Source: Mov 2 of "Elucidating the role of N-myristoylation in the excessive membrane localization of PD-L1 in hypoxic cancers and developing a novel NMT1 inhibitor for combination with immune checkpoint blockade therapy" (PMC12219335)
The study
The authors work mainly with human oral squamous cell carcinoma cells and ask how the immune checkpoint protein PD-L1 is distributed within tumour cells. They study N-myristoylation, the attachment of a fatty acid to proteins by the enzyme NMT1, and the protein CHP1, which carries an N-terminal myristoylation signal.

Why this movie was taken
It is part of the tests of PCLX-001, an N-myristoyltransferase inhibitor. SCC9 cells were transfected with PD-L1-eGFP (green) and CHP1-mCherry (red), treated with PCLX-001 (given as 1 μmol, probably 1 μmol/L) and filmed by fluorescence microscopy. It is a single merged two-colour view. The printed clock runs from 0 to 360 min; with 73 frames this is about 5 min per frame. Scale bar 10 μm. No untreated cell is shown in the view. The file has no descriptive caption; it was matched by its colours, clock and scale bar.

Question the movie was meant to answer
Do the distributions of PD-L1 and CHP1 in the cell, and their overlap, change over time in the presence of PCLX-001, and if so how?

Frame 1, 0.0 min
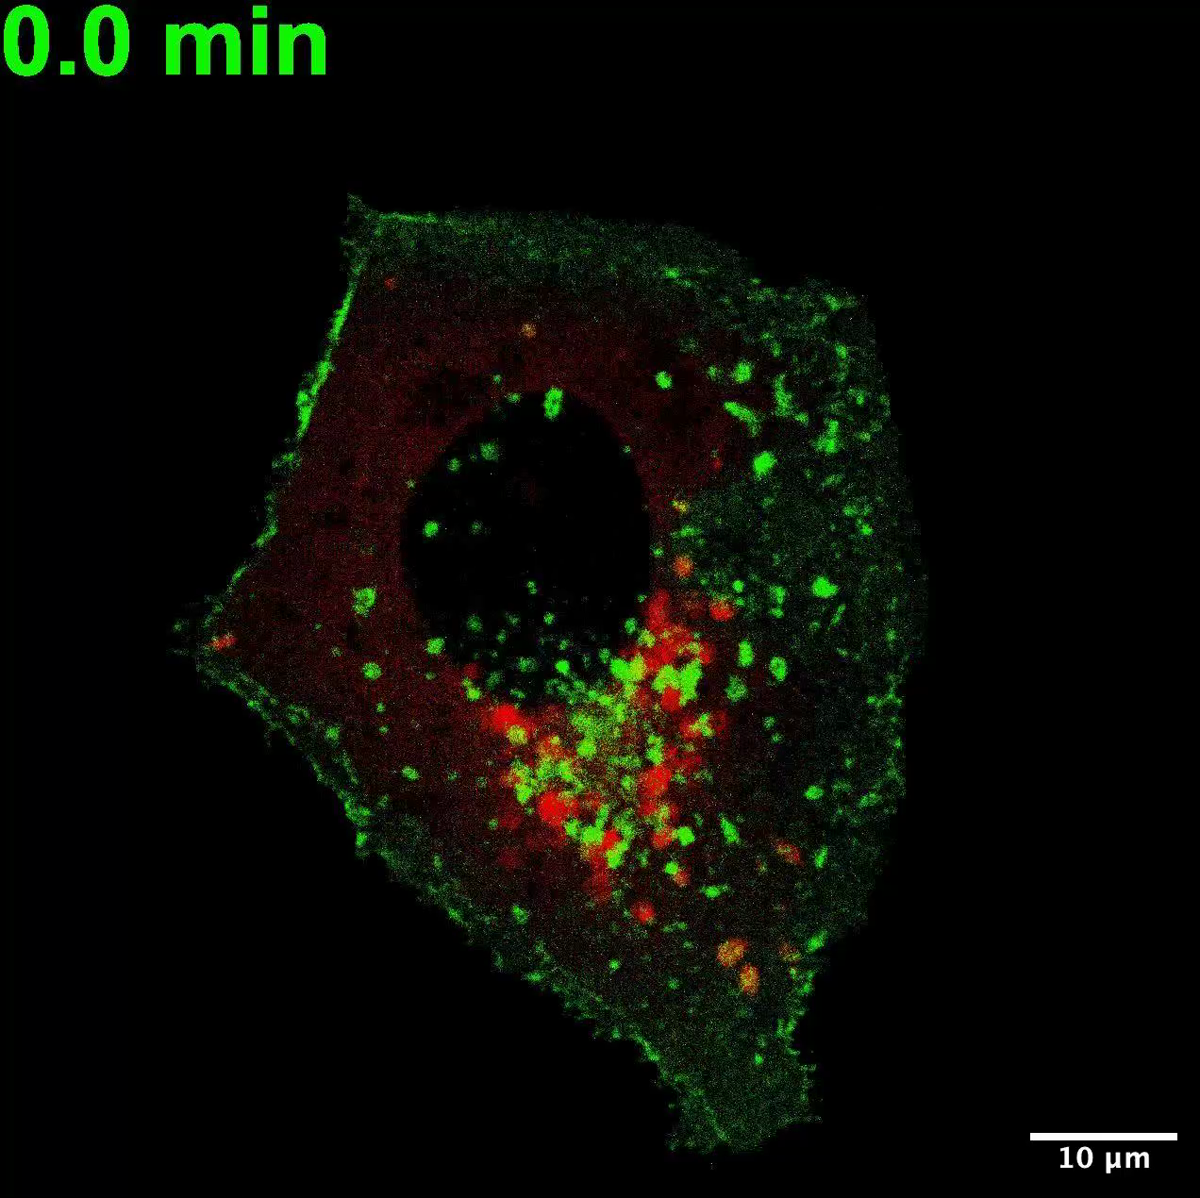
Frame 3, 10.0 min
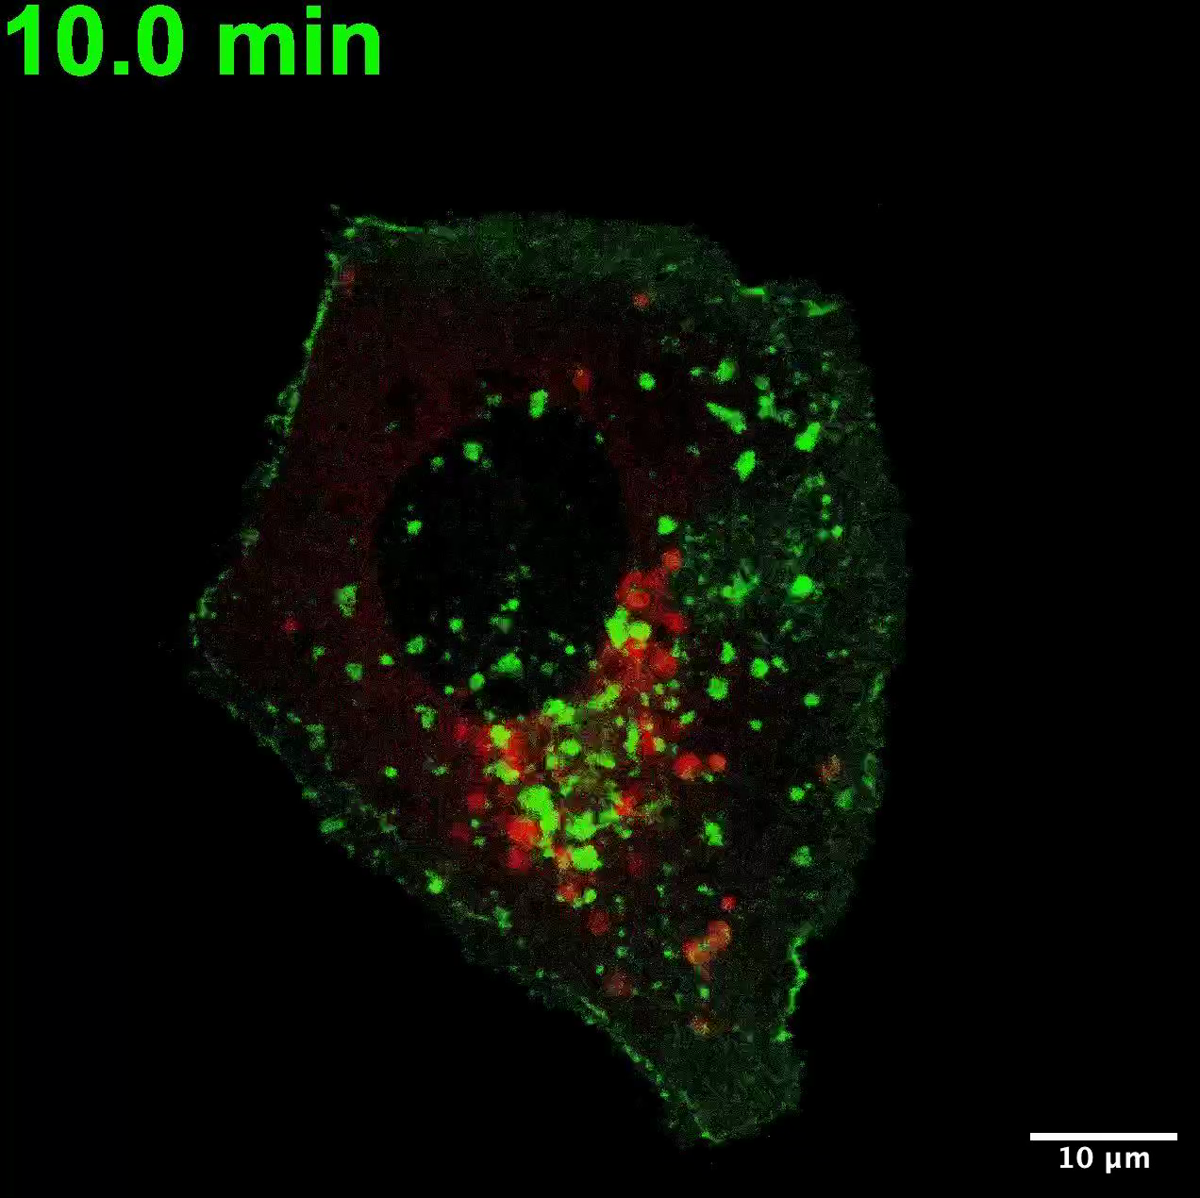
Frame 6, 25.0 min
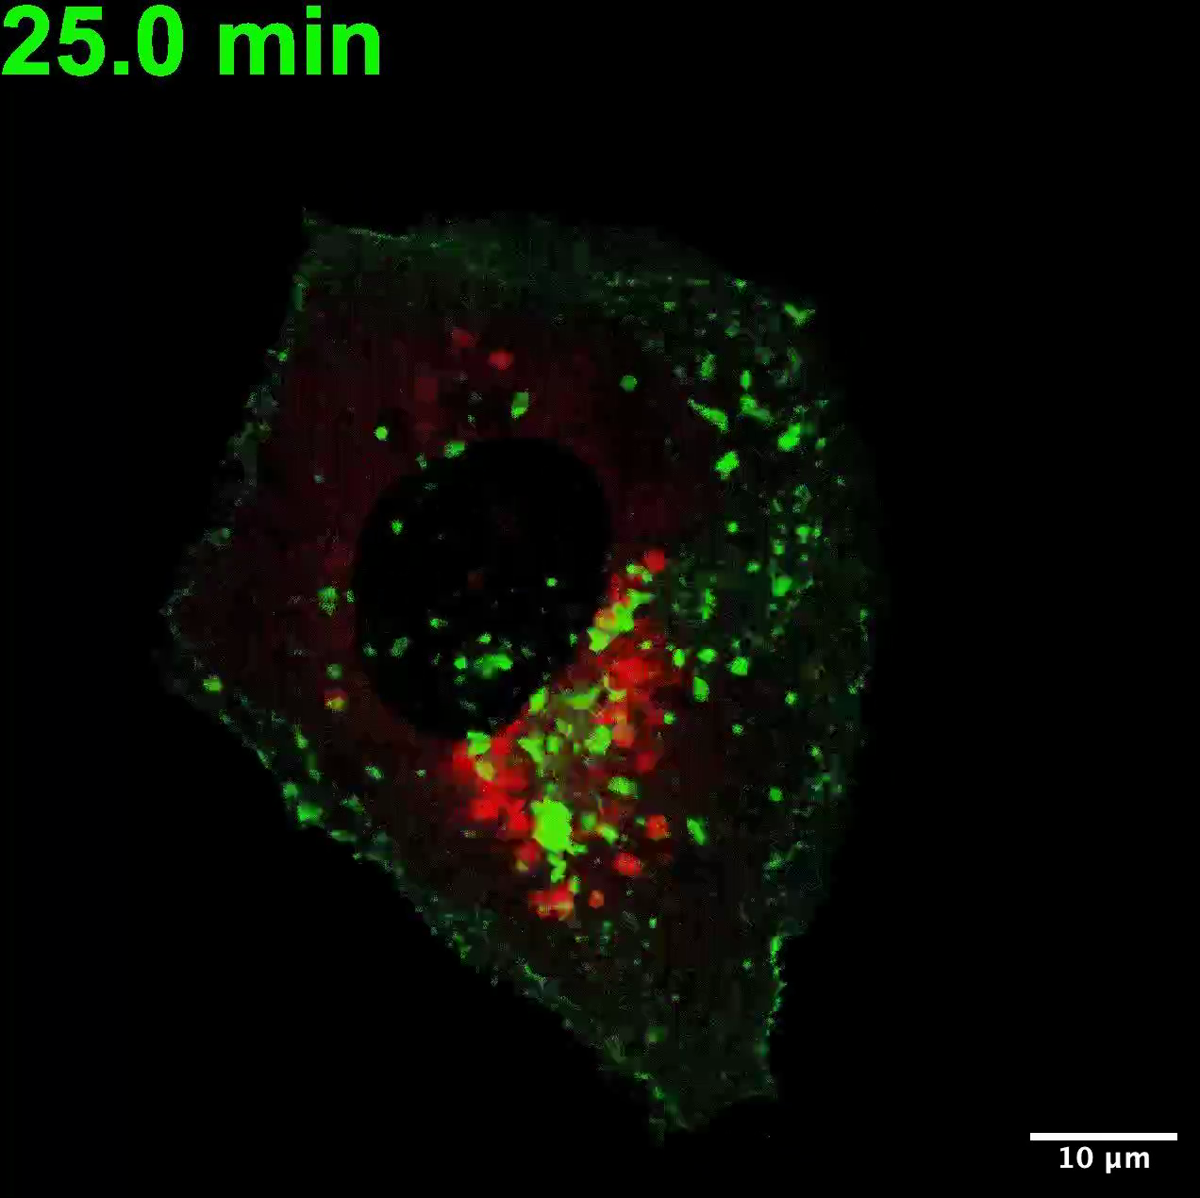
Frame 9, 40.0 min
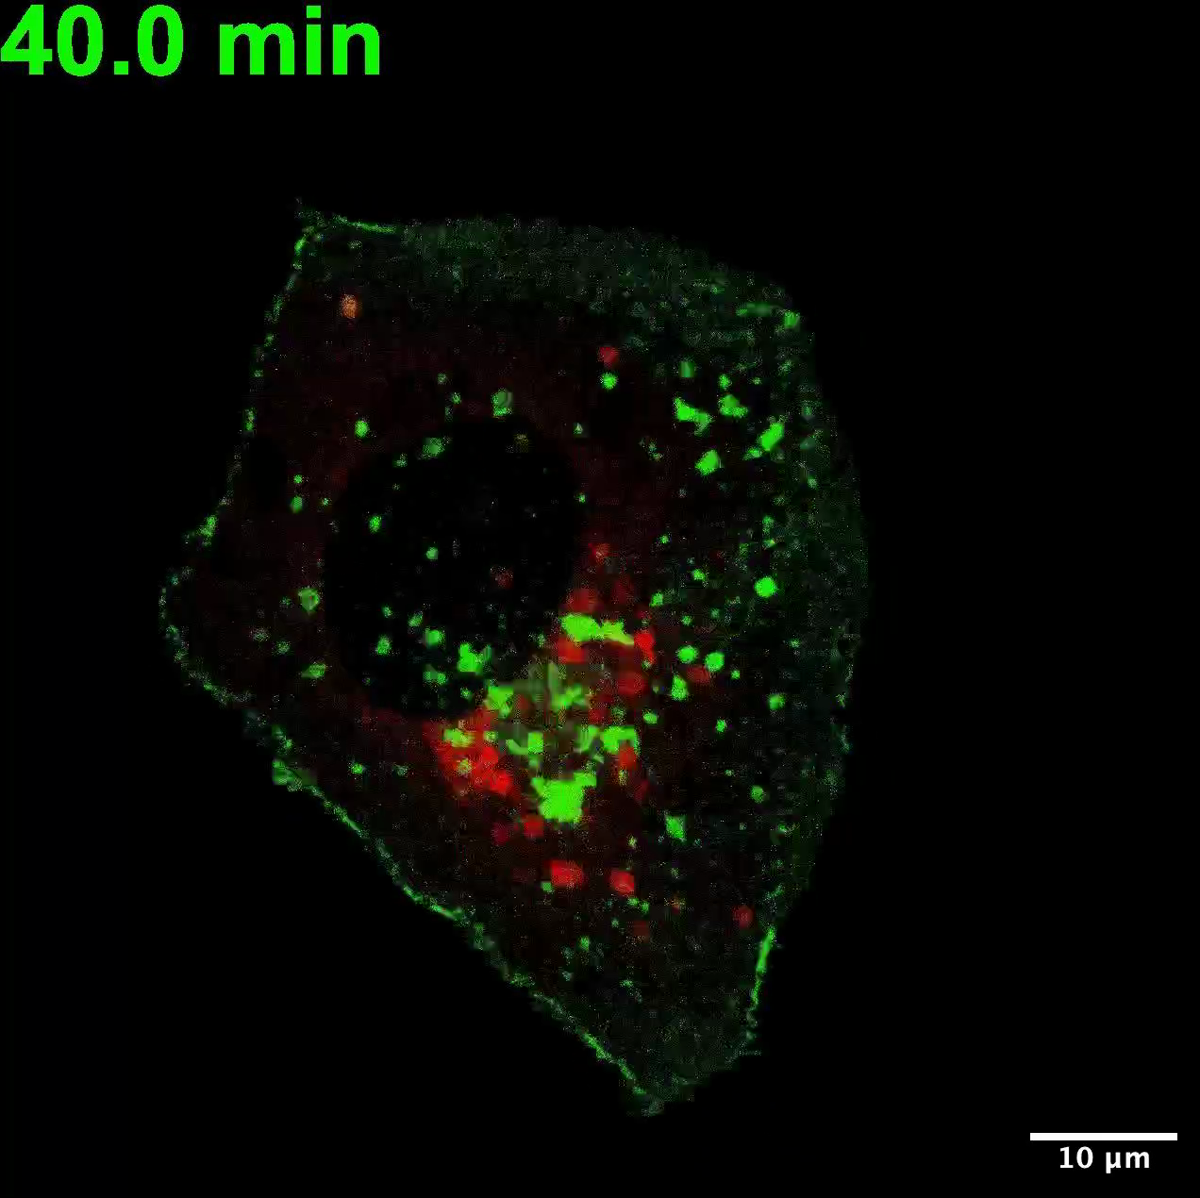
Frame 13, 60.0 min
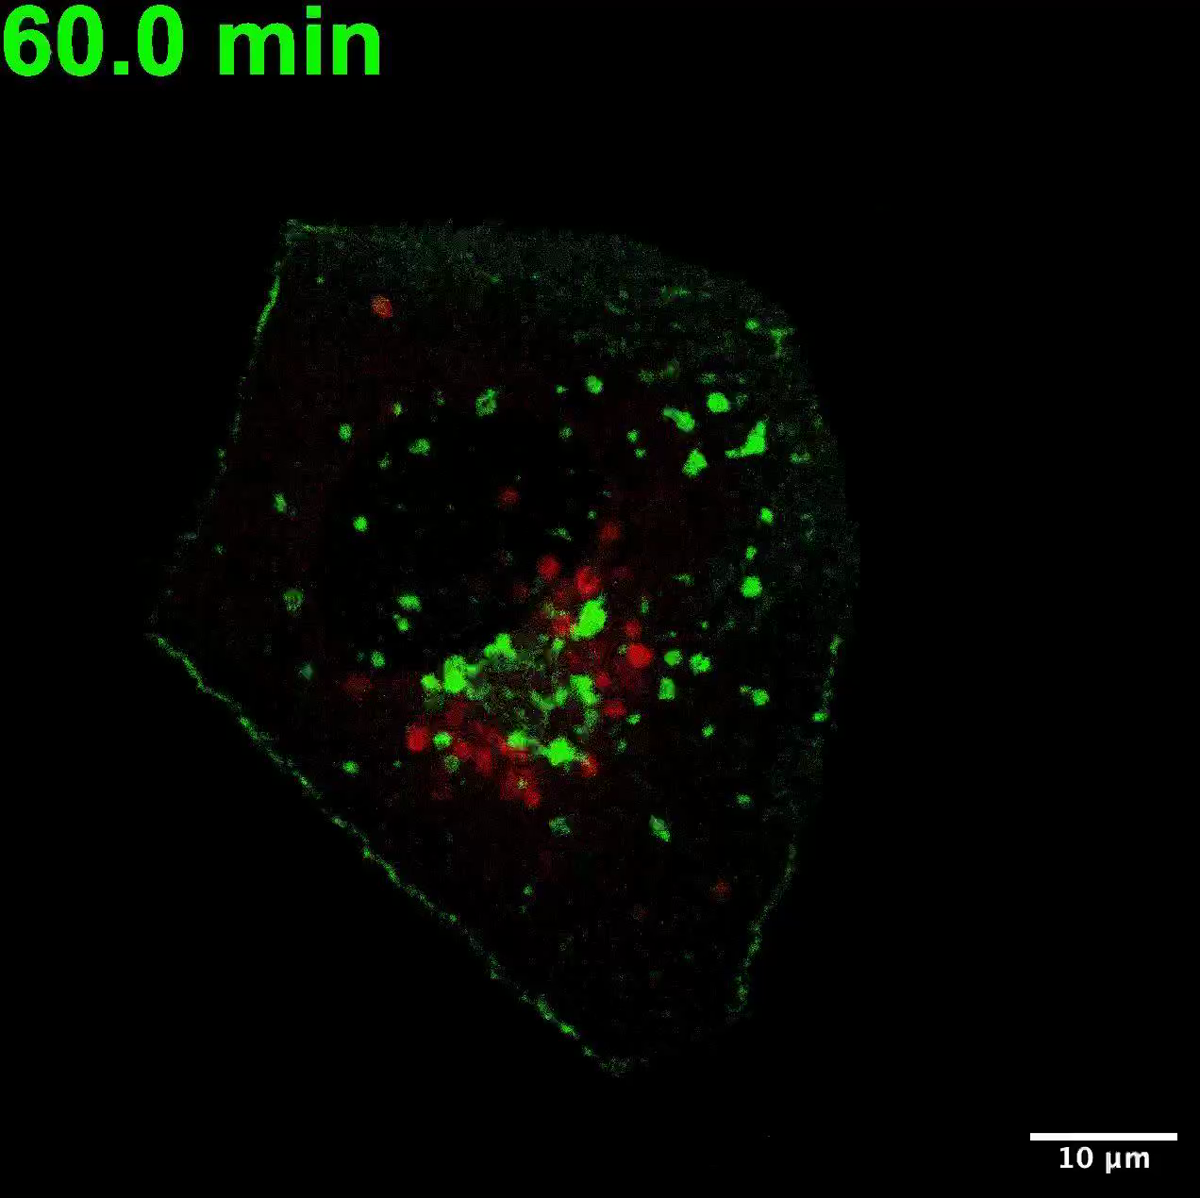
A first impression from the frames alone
PD-L1 and CHP1 go from interleaved to almost fully segregated territories. Seen: at 0-25 min the two signals interleave beside the nucleus with several mixed bodies. By 75 min CHP1 is a collar, and after about 295 min it forms two packed flanking groups with very few mixed pixels. The earlier notes estimated overlap falling from about 24% to 1% of CHP1-rich area. This bears directly on the movie's question. Inference: real endosomal sorting, loss of PD-L1 from CHP1 compartments, or cell flattening that removes projection overlap. PCLX-001 cannot be credited without a control.

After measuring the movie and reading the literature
PD-L1 and CHP1 compartments separate near nucleus
In one filmed cancer cell given an NMT inhibitor, PD-L1 and CHP1 signals that start out intermingled beside the nucleus separate over six hours into a PD-L1 centre with CHP1 clusters at its sides; the cause is untested because there is no untreated cell.

The tests that would give this movie a cause are missing: no vehicle-treated cell, no z-stack, no separate channels, no compartment markers, one cell. The second movie is identical in 73 of 73 frames, so nothing could be replicated.

What is seen, in 1 of 1 cell, is real. PD-L1 and CHP1 begin intermingled beside the nucleus and end as a PD-L1 core with CHP1 bodies packed on either side. Overlap of the brightest 15% of each channel fell from 17% in the first half hour to 1% in the last hour. Mixing at the 1-um scale fell from 0.58 to 0.11 and the distance from CHP1 to the nearest PD-L1 rose from 0.5 to 2 um.

How large the fall is depends on processing. The merge shows green puncta with a red component, about 22%. Subtracting all, half or none of it gives falls of 17 to 1%, 22 to 4% and 28 to 12%; the direction holds in all three. Dimming alone can push a fixed-threshold value from 29% to 3%, so the first reader's 24% to 1% is partly brightness, but brightness-matched overlap still falls to under 4%.

Whether the proteins shared compartments at the start cannot be settled. With full leak correction overlap sits below a small-shift null in 69 of 70 frames, and CHP1 bodies hold PD-L1 no more than shifted positions early (74 of 222, against 30%). With no correction, 5 of 6 early frames are above the null and the ratio to the null does not fall. A few peripheral bodies in frames 1-4 look truly mixed. I had first read the start as below chance and withdraw that.

The best reading, inferred at about 45%, is rearrangement of two mostly distinct vesicle populations. Focus change contributes around 50-100 min, but overlap is lowest when the nucleus is sharp again, and the footprint does not expand. CHP1 stays on bright bodies instead of becoming diffuse, which does not favour simple loss of its lipid anchor, but tag behaviour in lysosomes (PMC3931630) and wider NMT effects on lysosomes (PMC7371688) are open too.

The paper already reports reduced colocalisation over time and shows this cell in Fig 6N, without a plot or control for it. It credits PCLX-001; that step is not shown by this movie.

Verdict: observation confirmed, already reported, cause cannot be told. Decisive tests: vehicle and mutant-CHP1 cells, raw channels with bleed-through controls, markers, and tracked bodies in 3D.

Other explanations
(a) PCLX-001 blocks CHP1 myristoylation and so separates it from PD-L1 membranes (the authors' reading), about 20%. For: same direction; less CHP1-PD-L1 binding after NMT1 knockdown and different patterns with mutant CHP1 in 293T cells (Fig 5C, 5L, 5N-P); possible early sharing. Against: no vehicle movie; CHP1 stays on bright bodies rather than turning diffuse; myristoylation is generally co-translational (established knowledge; abstract), so existing CHP1 should keep its lipid, yet mixing already drops within 25-100 min.
(b) Focus or projection change, about 20% as main cause. For: nuclear edge blurs at about 50-100 min; no z-stack. Against: the nuclear outline is sharp again late and near its first size (about 265 and 250 um2) while overlap is lowest; footprint shrinks (2318 to 1537 um2, partly dimming), not expected from flattening.
(c) Bleaching, display scaling and channel leak, about 5% as sole cause. For: they change the size of the fall strongly. Against: the direction holds at all three leak settings, in rank-based and in brightness-matched measures.
(d) Acid-quenched GFP with persistent mCherry in lysosomes, about 10%. For: known tag behaviour (PMC3931630); a few orange bodies early and mostly red later. Against: it would not by itself move territories apart. No marker; untested.

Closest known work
Nearest is the source itself, PMC12219335 (opened): same cell, same claim of falling colocalisation. Left as new here: only the quantification, its dependence on leak correction and brightness, and the core-and-flanks description. PMC12409948 (opened): correction of the movie upload. PMC9951344 (passages opened): PD-L1-GFP overlaps Rab5, EEA1, LAMP1, Rab11 in HeLa and a drug changes its endosomal overlap; no CHP1 or NMT. PMC7371688 (passages opened): NMT1 inhibition prevents LAMTOR1 lysosomal localisation and lysosomal degradation; no PD-L1. PMC3931630 (passages opened): mCherry persistence and cleavage in lysosomes; a tag caveat. PMC10368425, PMC8190280 (openings only): CHP3 and NHE1-CHP1; neither tests this. My searches found no other paper pairing CHP1 with PD-L1.

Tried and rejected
Withdrawn: my first reading that overlap was below chance from the start. It depends on the 22% leak subtraction and reverses early without it. Region built from red density: unstable area, replaced by a 12-um circle. A first overlap script returned nothing. Flattening or dimming as the sole cause: not supported. MOESM11 as control: duplicate, 73 of 73 frames.

